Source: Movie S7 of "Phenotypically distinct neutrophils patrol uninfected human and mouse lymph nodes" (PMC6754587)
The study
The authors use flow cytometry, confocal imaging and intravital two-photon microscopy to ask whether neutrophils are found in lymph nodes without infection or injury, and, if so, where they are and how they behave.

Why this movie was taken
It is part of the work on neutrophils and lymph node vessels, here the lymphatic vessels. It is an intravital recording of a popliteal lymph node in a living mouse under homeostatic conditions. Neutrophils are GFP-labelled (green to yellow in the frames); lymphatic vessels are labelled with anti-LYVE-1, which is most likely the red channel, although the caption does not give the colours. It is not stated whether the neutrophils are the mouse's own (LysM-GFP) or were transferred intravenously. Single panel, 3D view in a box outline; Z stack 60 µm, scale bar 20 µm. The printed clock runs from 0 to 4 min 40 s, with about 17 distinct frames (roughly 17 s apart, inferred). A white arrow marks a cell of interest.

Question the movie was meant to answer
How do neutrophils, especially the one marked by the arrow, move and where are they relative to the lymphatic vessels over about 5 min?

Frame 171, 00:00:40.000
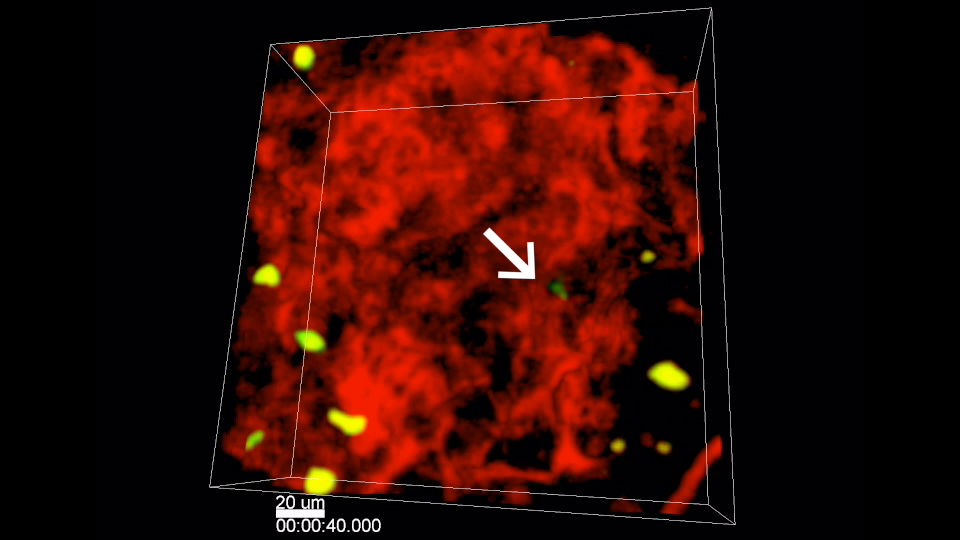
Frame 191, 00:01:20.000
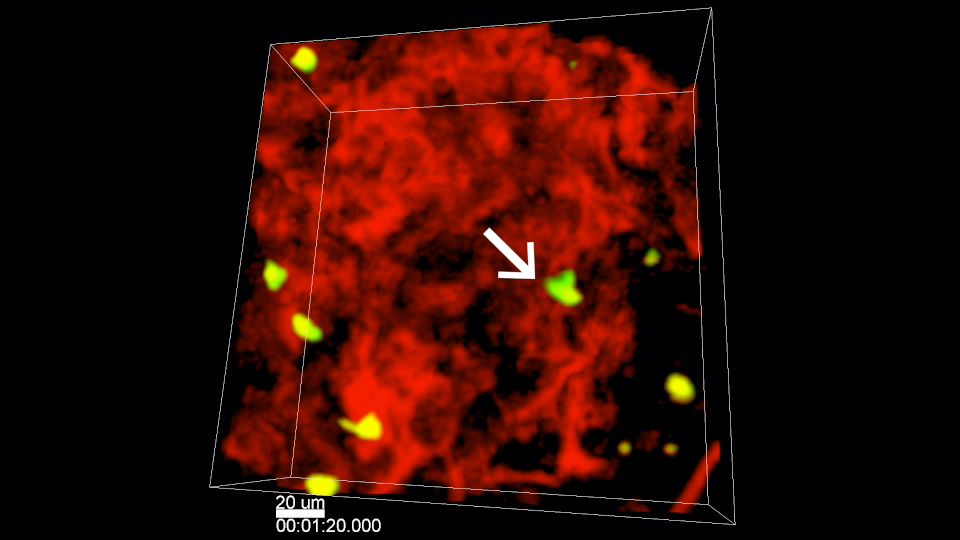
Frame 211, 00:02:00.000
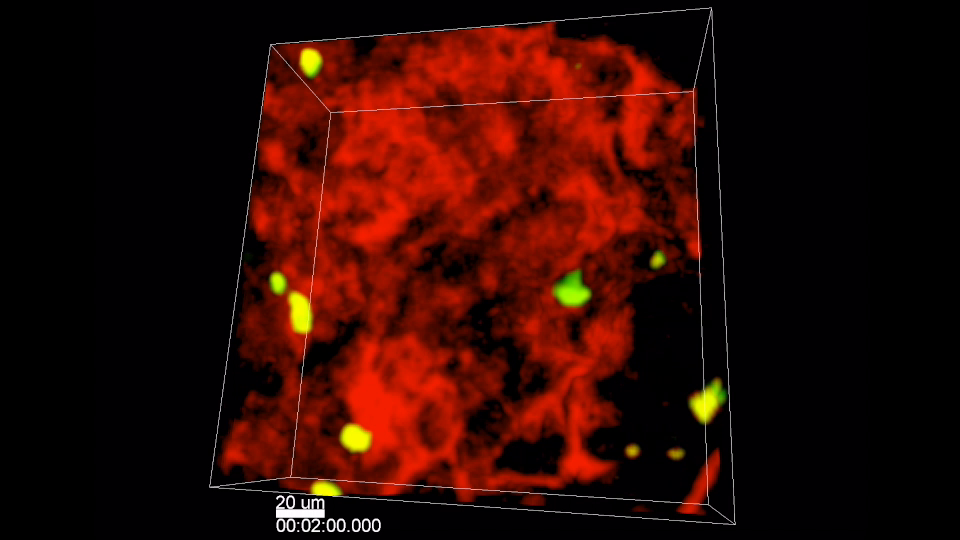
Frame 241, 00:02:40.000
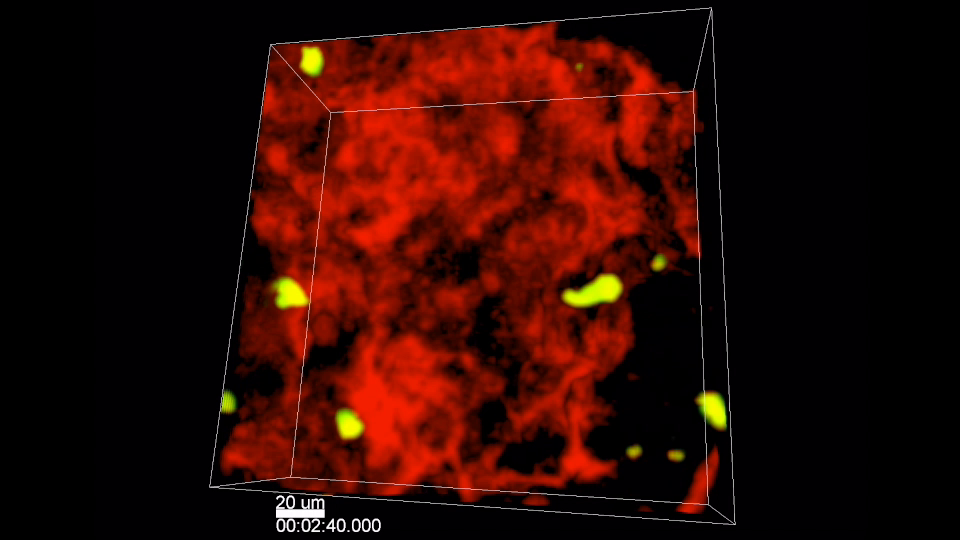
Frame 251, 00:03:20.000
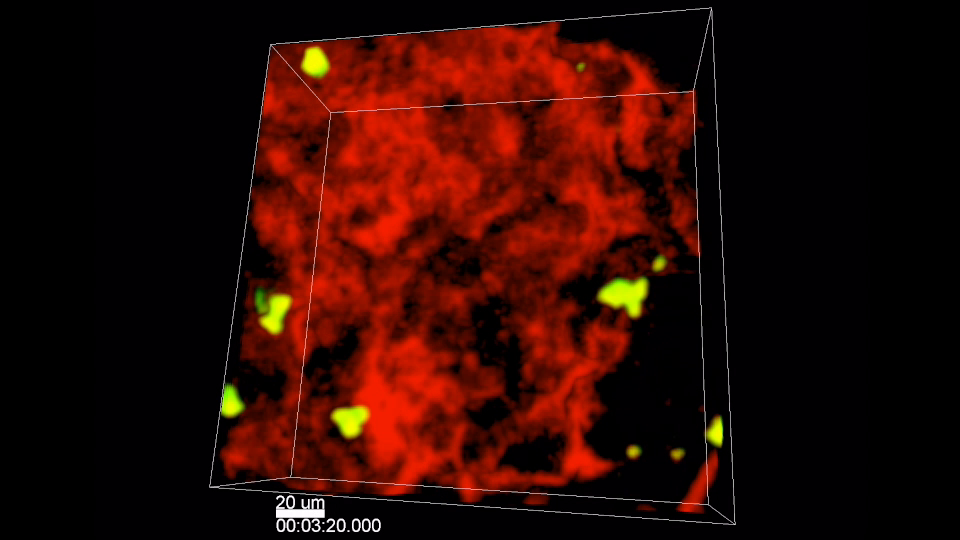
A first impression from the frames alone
The arrowed neutrophil holds a bright part and a dim arm for two time points, as if straddling a barrier. Seen: at 1:20 and 2:00 the cell has a bright lobe and a dimmer arm with a fairly clear step between them. The body stays nearly in place, the arm shrinks to a point, and by 2:40 the arm is gone, the whole cell is bright and sideways travel begins. Inference: the cell may occupy two depths or compartments for at least 40 s, then bring its rear through and be released. Established knowledge: leukocyte passage through endothelium commonly takes minutes and involves hourglass-like shapes. The arm could also simply lie deeper, lie behind LYVE-1 signal in the rendering, or be outside the sampled depth.

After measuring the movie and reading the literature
Half-dim neutrophil pauses, then brightens and moves
One neutrophil that the authors report as leaving a lymphatic vessel inside a mouse lymph node first shows as a dim speck, sits almost still for two images (40 seconds apart) with a brighter and a dimmer part, then becomes uniformly bright and crawls off; whether it was squeezing through a vessel wall cannot be tested from this movie.

What cannot be tested comes first. Deciding whether this neutrophil straddles a lymphatic wall needs side-on sections of the raw stack and a wall marker. The movie is a 3D rendering, so depth is unavailable. Everything below concerns 1 cell, in 1 movie, at 2 time points.

Neutrophils reach lymph nodes through blood vessels and, the authors argue, through lymphatics. Movie S7 is the movie cited for the second route. It contains eight stacks 40 s apart. The arrowed cell is a faint speck at 0 and 40 s, an unevenly bright body at 80 and 120 s, and uniformly bright from 160 s; its projected area grows from 2 to 224 µm². After drift correction it moves 1-2 µm per interval around the two-toned samples and 8-14 µm per interval afterwards. So pause, brightening and release are seen.

The signs of a barrier are not. Brightness rises smoothly from arm to body, there is no waist, and the whole cell, not just the arm, is still dim. At 80 s the green two-tone is weak and depends on the mask (0.78 or 0.825).

The comparison cuts both ways. In S7 only 4 of 49 detections are strongly two-toned in green: this cell once, a probable overlapping pair twice, and one right-hand cell in the LYVE-1-poor area. So the look is uncommon in S7, which favours something particular about this cell, yet it occurs where no LYVE-1 wall is visible. In other movies it appears in 142/2606 (S3) and 69/411 (S8) detections, which are repeated and not independent.

My reading (about 55%) is movement along the viewing axis with the rear deeper or thinner, followed by crawling in the plane. Straddling a wall remains at about 25%. The cell emerges at a dim gap in the LYVE-1 network, but a gap in a projection is not a pore. Drift is fastest during these samples and nearby LYVE-1 area falls 27%, so tissue movement in depth may contribute. LYVE-1 covering the arm is disfavoured at 120 s but not at 80 s.

The paper already reports this cell as lymphatic-to-node entry. Fig. 3G shows the speck and the later bright cell but neither two-toned sample. Another study found that resting neutrophils delivered by lymph stay out of the parenchyma of resting nodes, so compartment and direction remain open. T cells crossing the sinus floor show a similar slow-then-fast order. What is left is a small, ambiguous detail of a reported event.

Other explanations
(A) Straddling a lymphatic wall or sinus floor for at least 40 s, about 25%. FOR: pause then release; two-tone is rare among single cells in S7; emergence at a LYVE-1-dim gap present at 0-40 s, though the cell itself may have caused that dimness. AGAINST: no neck, smooth gradient; 1 other apparently single cell, in the LYVE-1-poor area, is as two-toned (120 s: red 0.45, green 0.66), but it lies at the box edge and could be two cells. (B) Tissue drift in depth, stack edge or focus, about 12%. FOR: lateral drift is fastest at 40-120 s (about 3.6 and 4.2 px per step); right-middle red area falls 27% versus 6% overall. AGAINST: small fixed objects change little (green 122 to 119; 124 to 113). (C) Two overlapping cells, about 5%. AGAINST: one object at 160 s, nothing dim left. (D) Arm covered by LYVE-1 in the rendering, about 3%. AGAINST at 120 s: arm red 67-79, surrounding ring 108. This does NOT hold at 80 s, where arm red is 107-130 and ring 105, so cover is not excluded then.

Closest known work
Nearest: PMC6754587 (source, opened), the same cell reported as entering the node from a lymphatic. Left as new: only an undescribed pause of two samples with uneven brightness. PMC7048855 (opened): activated T cells crawl on the sinus floor at about 12 µm/min, cross through preformed pores, and speed up on crossing; similar slow-then-fast order, different cell and labelling. PMC8231499 (opened): resting neutrophils injected into the afferent lymphatic stay in subcapsular and medullary sinuses and do not enter the parenchyma of non-inflamed nodes; this is in tension with the source's reading. PMC9715433 (opened): HEV crossing, T cells <2 min, 6 min cited for neutrophils in inflamed venules; different vessel. PMC5347029 (opened): neutrophils enter and crawl in inflamed cremaster lymphatics (5.8 µm/min); opposite direction. PMC8437435 (opened): neutrophils cross blood endothelium within minutes. PMC4401519 (opened): neutrophil influx in immunised nodes. PMC4479041 (search listing only).

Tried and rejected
Hole left by the cell: red in its footprint falls from 70 to 20 at 200 s (57% of pixels <30 versus 33-44% in nearby control pixels), which favours a hole, but by 280 s it is 27% versus 39-51%, which does not; no hole claimed. Sharp step and hourglass neck: not found in projection. Seventeen time points: false, 8. My line profiles for the right-hand and left-hand cells missed their targets and were not used. An earlier wording, that the two-tone look is common in these renderings, was too wide: 4 of 49 detections in S7.

